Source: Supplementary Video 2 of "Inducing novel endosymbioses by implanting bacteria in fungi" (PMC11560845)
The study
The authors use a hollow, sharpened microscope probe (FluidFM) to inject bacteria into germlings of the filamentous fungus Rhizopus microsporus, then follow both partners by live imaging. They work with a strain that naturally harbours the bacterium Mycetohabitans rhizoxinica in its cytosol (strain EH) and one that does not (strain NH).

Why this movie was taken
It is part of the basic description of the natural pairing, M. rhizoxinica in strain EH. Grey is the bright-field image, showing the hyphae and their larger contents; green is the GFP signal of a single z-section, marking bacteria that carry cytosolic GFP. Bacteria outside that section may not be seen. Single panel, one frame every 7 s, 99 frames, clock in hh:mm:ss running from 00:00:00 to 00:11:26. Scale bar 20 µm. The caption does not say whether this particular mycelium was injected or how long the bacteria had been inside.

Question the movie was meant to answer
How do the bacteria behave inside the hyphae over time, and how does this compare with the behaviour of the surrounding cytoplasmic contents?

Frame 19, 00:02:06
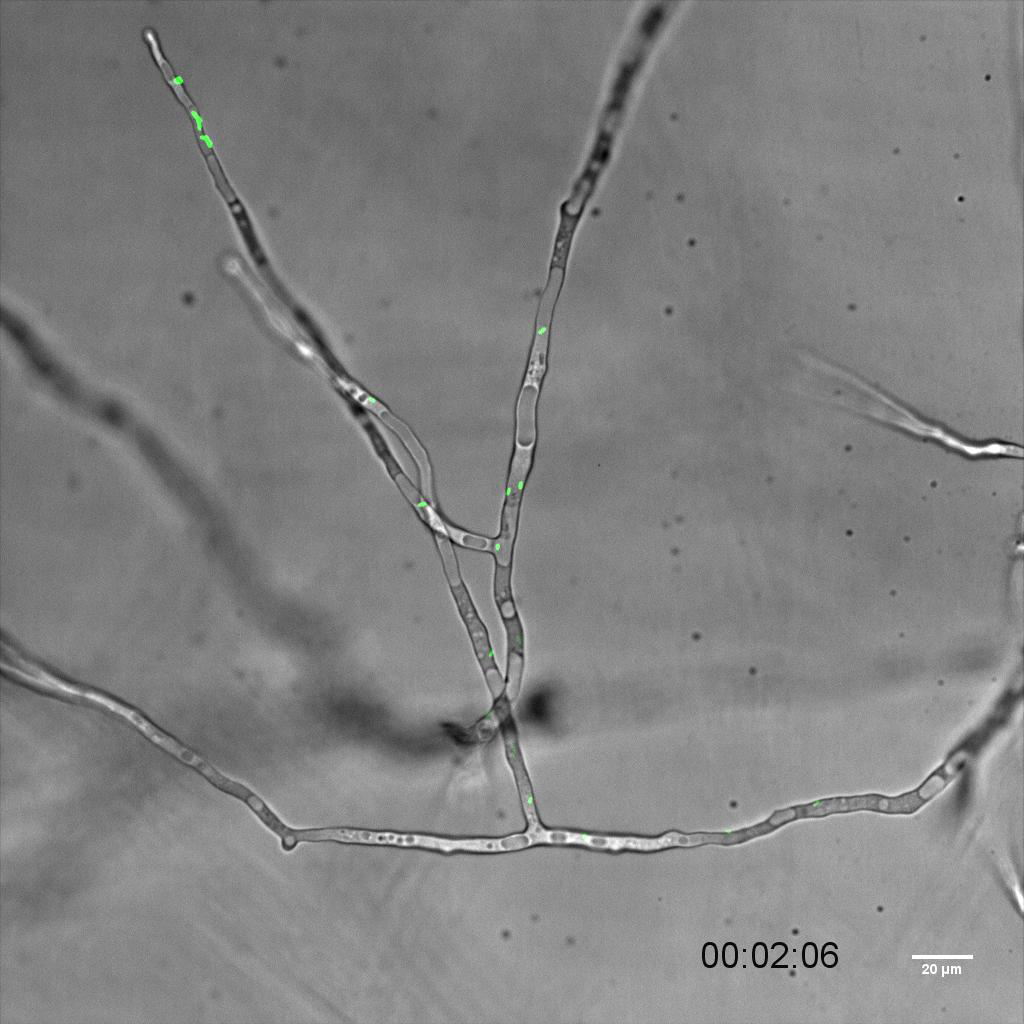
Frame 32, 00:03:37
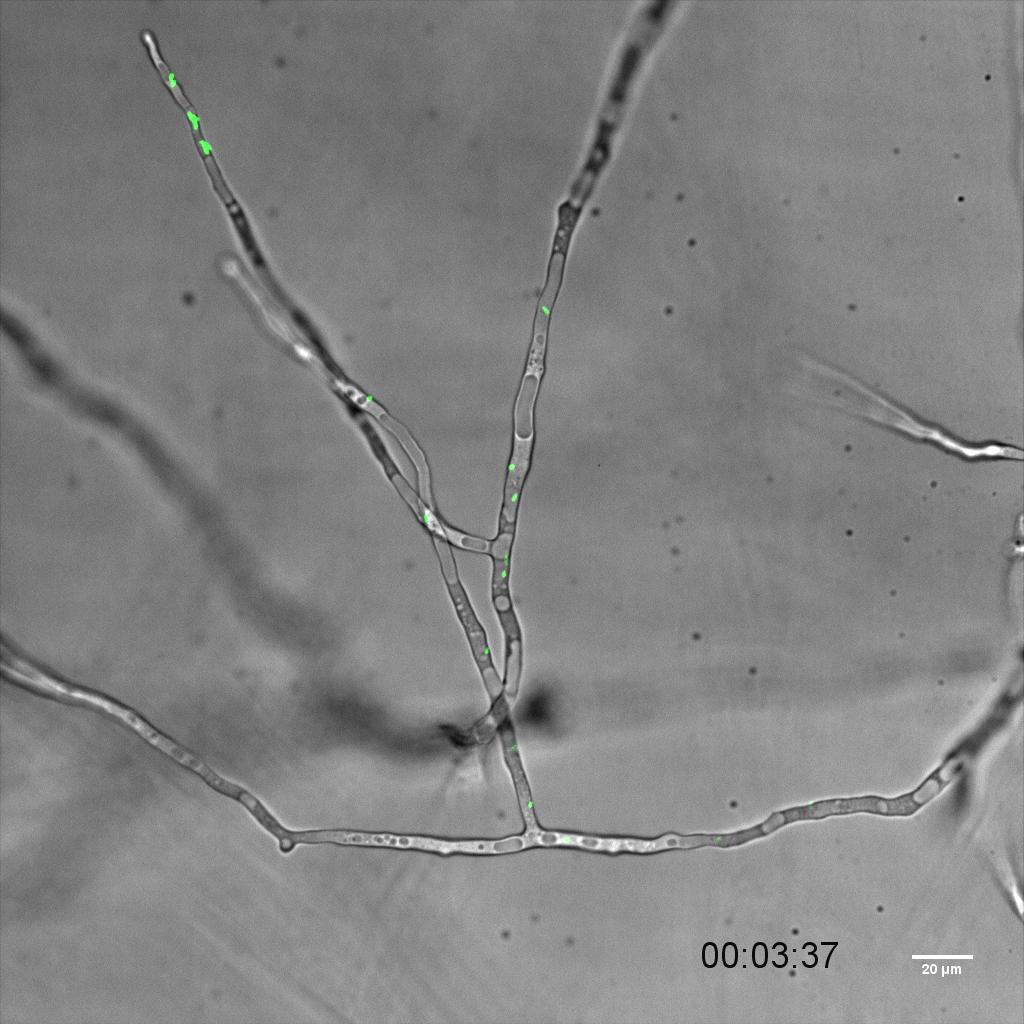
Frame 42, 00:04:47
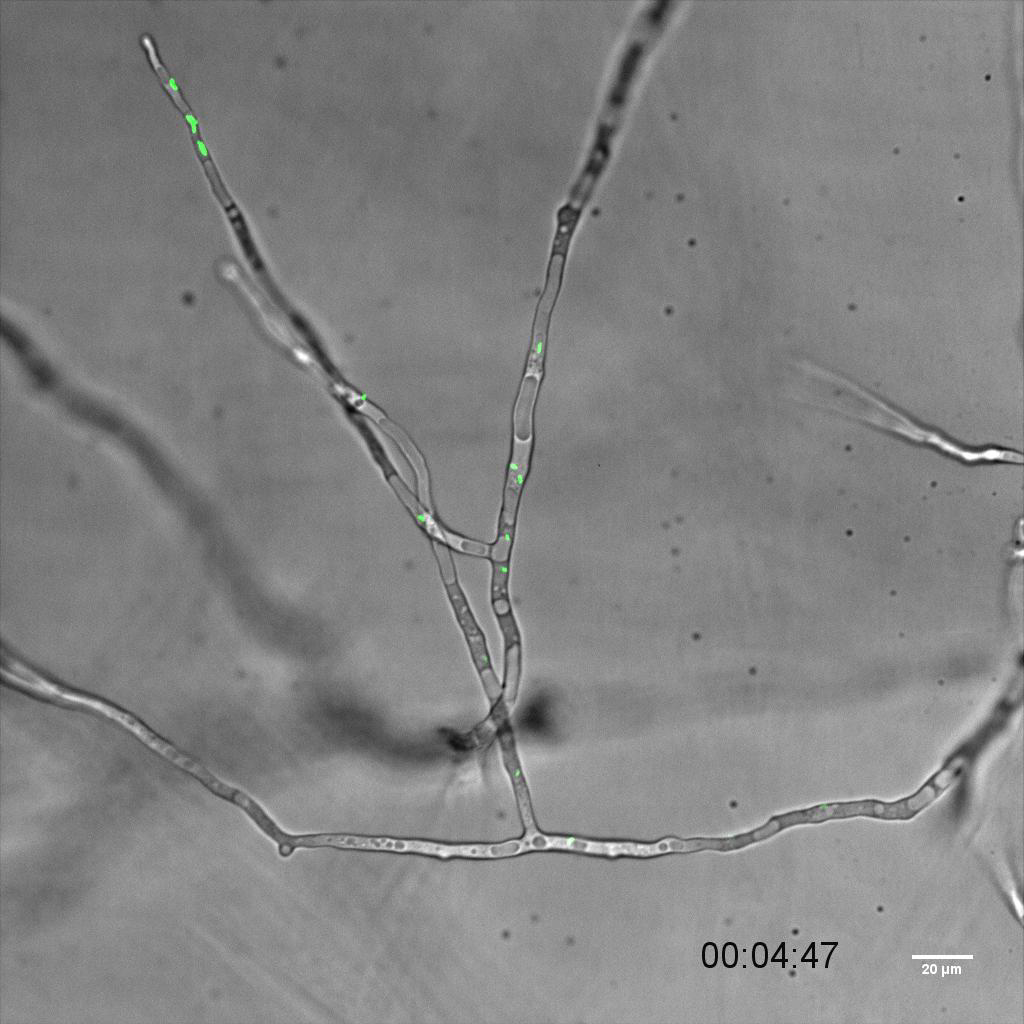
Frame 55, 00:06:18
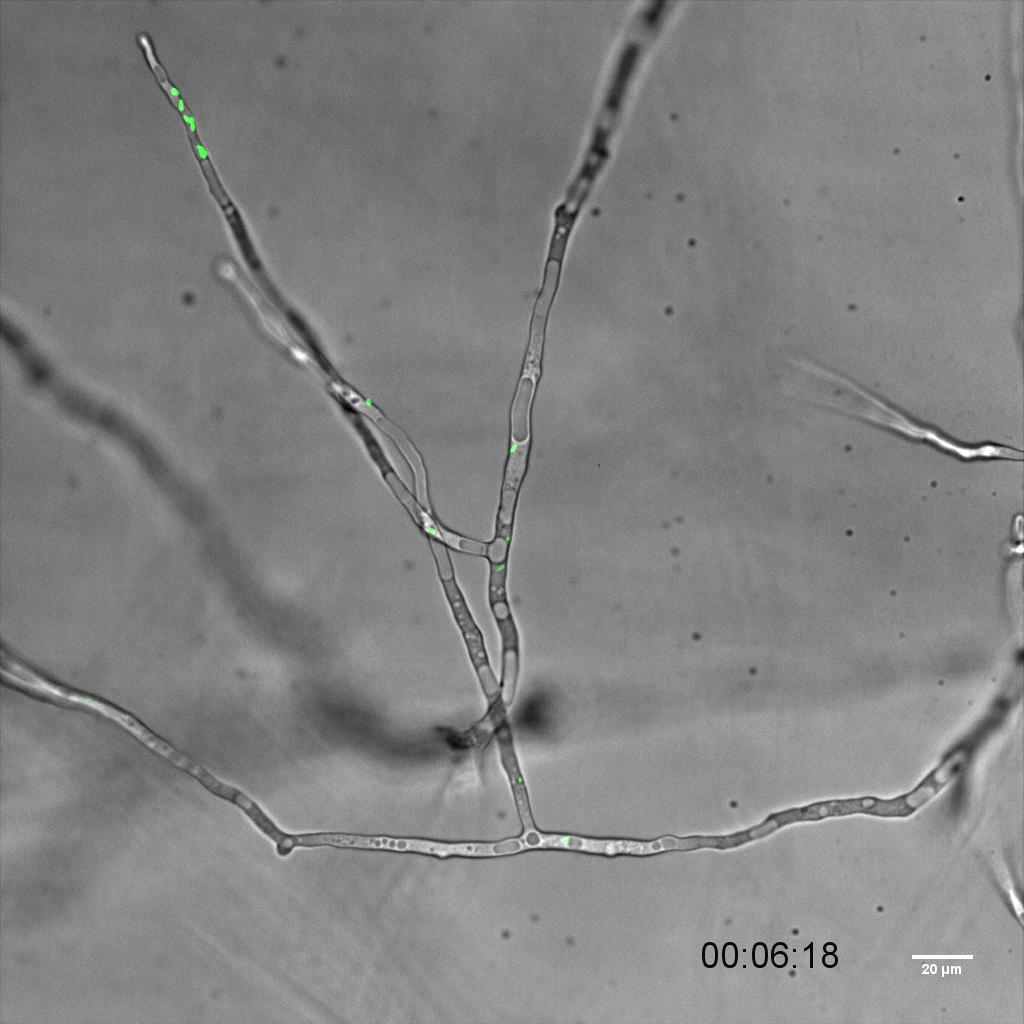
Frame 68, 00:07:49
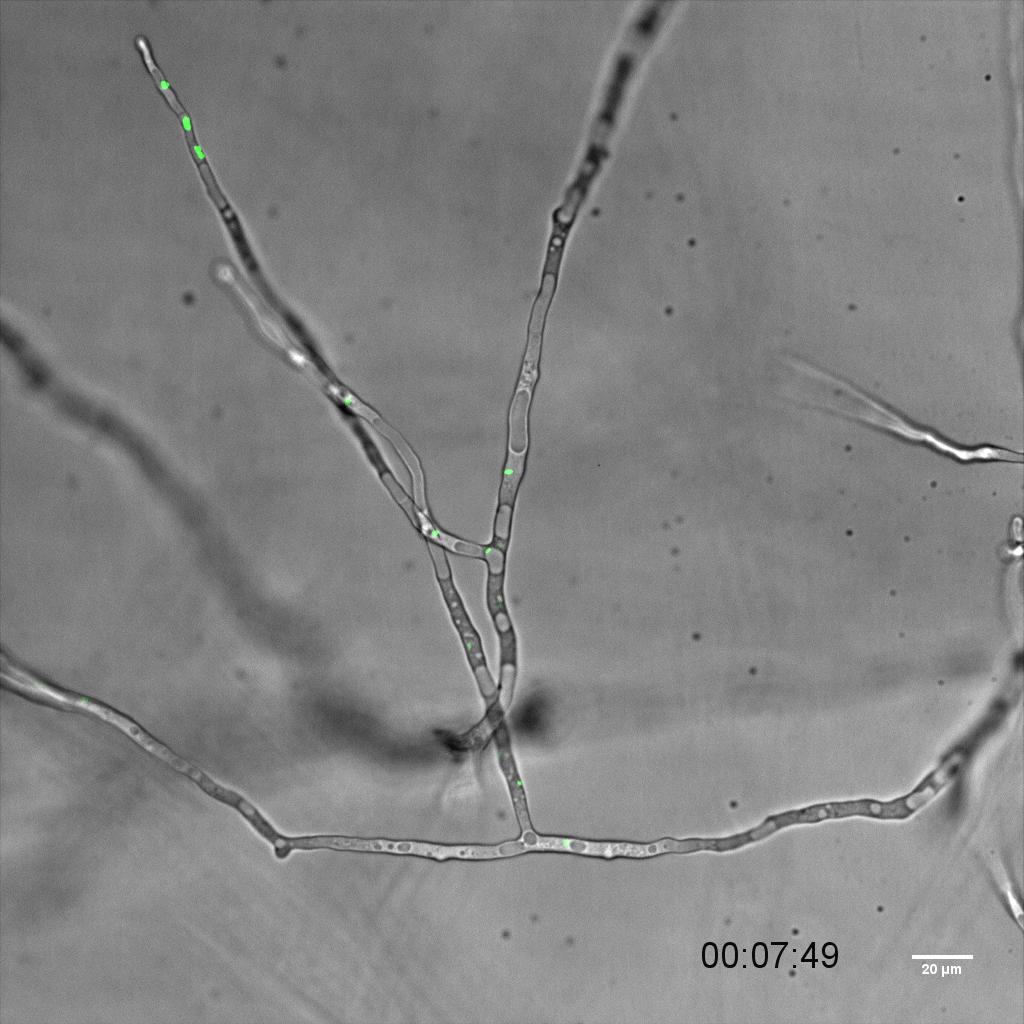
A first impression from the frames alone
Bacteria keep running, pausing and reversing after cytoplasmic flow has stopped. Seen: vacuoles and plug shift by only about 1-3 µm, yet single bacteria make runs of 10-30 µm in seconds, hold for up to a minute and reverse. One goes back about 30 µm toward the junction while its neighbour stays at the vacuole's edge and a third leaves tipward near 2 µm/s. Inference: diffusion and a single bulk stream cannot do this. Saltatory two-way movement resembles known microtubule motor transport of endosomes in fungi. Motility driven by the bacterium itself or by actin remains possible. A bacterium handled like host organelle cargo would be a notable form of symbiosis.

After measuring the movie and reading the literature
Bacteria travel in hyphae when flow stalls
While the fluid inside one fungal thread briefly stands still before reversing, some of the bacteria in it still run, pause and turn round at up to about 2 micrometres per second; the authors already report such movement and suspect, without having seen the tracks, that the fungus's microtubules carry them.

What is missing comes first. No movie here shows microtubules, removes them, disables a kinesin or follows inert particles, so the cause of this movement is untested. The only intervention, the dynein inhibitor ciliobrevin D, is shown for one germling per arm and, on my measurement, also slowed the rest of the cytoplasm: bright-field change inside the hypha fell from 3.8 to 2.2 times background and was 3.0 on recovery.

The movement itself is real. In the main hypha the contents stream tipward for about three minutes, rest around frames 33-50, then reverse. Five landmarks shift 0.65-2.1 µm over frames 33-55 and 3.0-4.9 µm by frame 64, never more than 0.8 µm between frames. The first reader's 1-3 µm is therefore right for the true stall, not for its last frames.

During that stall, 14 of 86 linked bacterial steps exceed 3 µm, seven each way, and the count hardly depends on the linking limit above 6 µm. Without using identities, 9 of 15 equal-count frame pairs still need such a step. Most steps are small. Two excursions are long: one bacterium waits nearly two minutes, then leaves tipward at 2 µm/s; another goes about 29 µm toward the junction in 28 s, while its neighbour stays at the vacuole's edge for about 70 s. Each single identity is inferred across 7 s gaps in one optical plane.

Similar two-way movement appears in three of four other movies opened, including the non-native strain; none was tested for a flow stall, and the E. coli movie is too slow to compare. After ciliobrevin D the bacterial signal nearly freezes (frame overlap 0.61 before, 0.89 after) and partly recovers (0.70), with DMSO at 0.51 throughout. Diffusion and a single bulk stream cannot make the long runs. Motor transport is the best account, at about 75%; motor-driven streaming, actin and bacterial motility remain open.

The finding belongs to the authors. This video's caption says the bacteria move both ways, faster than and against the bulk flow; the text proposes microtubule motors with adaptors or hitchhiking, and the review file argues for its novelty. The nearest outside case I opened is Orientia, a cytosolic bacterium moved by dynein; Wolbachia and fungal endosomes are related. Left as new are counts from one hypha and the use of the flow reversal as a control. Fig. 2 and the Supplementary Tables add no tracks or speeds.

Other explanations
Diffusion: under 1% for the two long excursions (inference: 14 µm in 7 s needs D of order 10 µm²/s); it or jitter may account for many of the small steps. 
Single bulk stream: excluded for the runs (landmark step 0.8 µm or less); it carries paused bacteria. 
Thin counter-streams, or streaming driven by motors: about 12%; raised because the drug also slowed the cytoplasm. Against: granules keep their lanes, but 7 s bright field cannot see narrow streams. 
Bacterial self-propulsion: about 5%; the drug arrest argues against it, but its effect on bacteria was not tested. 
Actin-based movement: about 6%; no actin test. 
Swaps or out-of-plane replacement producing the whole pattern: about 2%; the identity-free check still needs steps above 3 µm in 9 of 15 frame pairs, though this does not exclude replacement with equal counts.

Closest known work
Nearest: PMC11560845 (source, opened, passages): same movie, same claim, same proposed mechanism; lacks step and pause counts and the flow-reversal control. 
PMC12229497 (opened, passages): Orientia, a cytosolic bacterium moved by dynein through ScaC and BICD adaptors; runs of about 2-20 µm at 0.09 µm/s. Same principle; animal host, toward the nucleus, far slower, mechanism proven there. 
PMC6110520 (opened, passages): Wolbachia, dynein then kinesin in the fly germline; stage-specific direction. 
PMC4148197 (opened, passages): fungal early endosomes move both ways by kinesin-3 and dynein and carry hitchhikers; organelle, not bacterium. 
PMC9882315 (abstract only): Woronin bodies hitchhike both ways on endosomes. 
PMC4166002 (opened, keyword search): invasion by the same bacterium; no hit on movement inside hyphae.
Left as new: only the counts and the use of the flow reversal as a natural control, from one hypha.

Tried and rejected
Registration on the hypha gave shifts up to 12 px because the contents move; replaced by background specks. E. coli as inert control: Video 5 is a montage running over hours. First bright-field mask under ciliobrevin D failed in the 'before' panel (ratio 0.63); redone in a check with over 98% of bacterial signal inside the mask in 5 of 6 panels (0.48 in the recovered DMSO panel). The redone measure went against a bacterium-specific drug effect and is reported as such. Video 3 is crowded and drifts, so its kymograph covers 40 frames; I count it only as two-way movement with short runs.

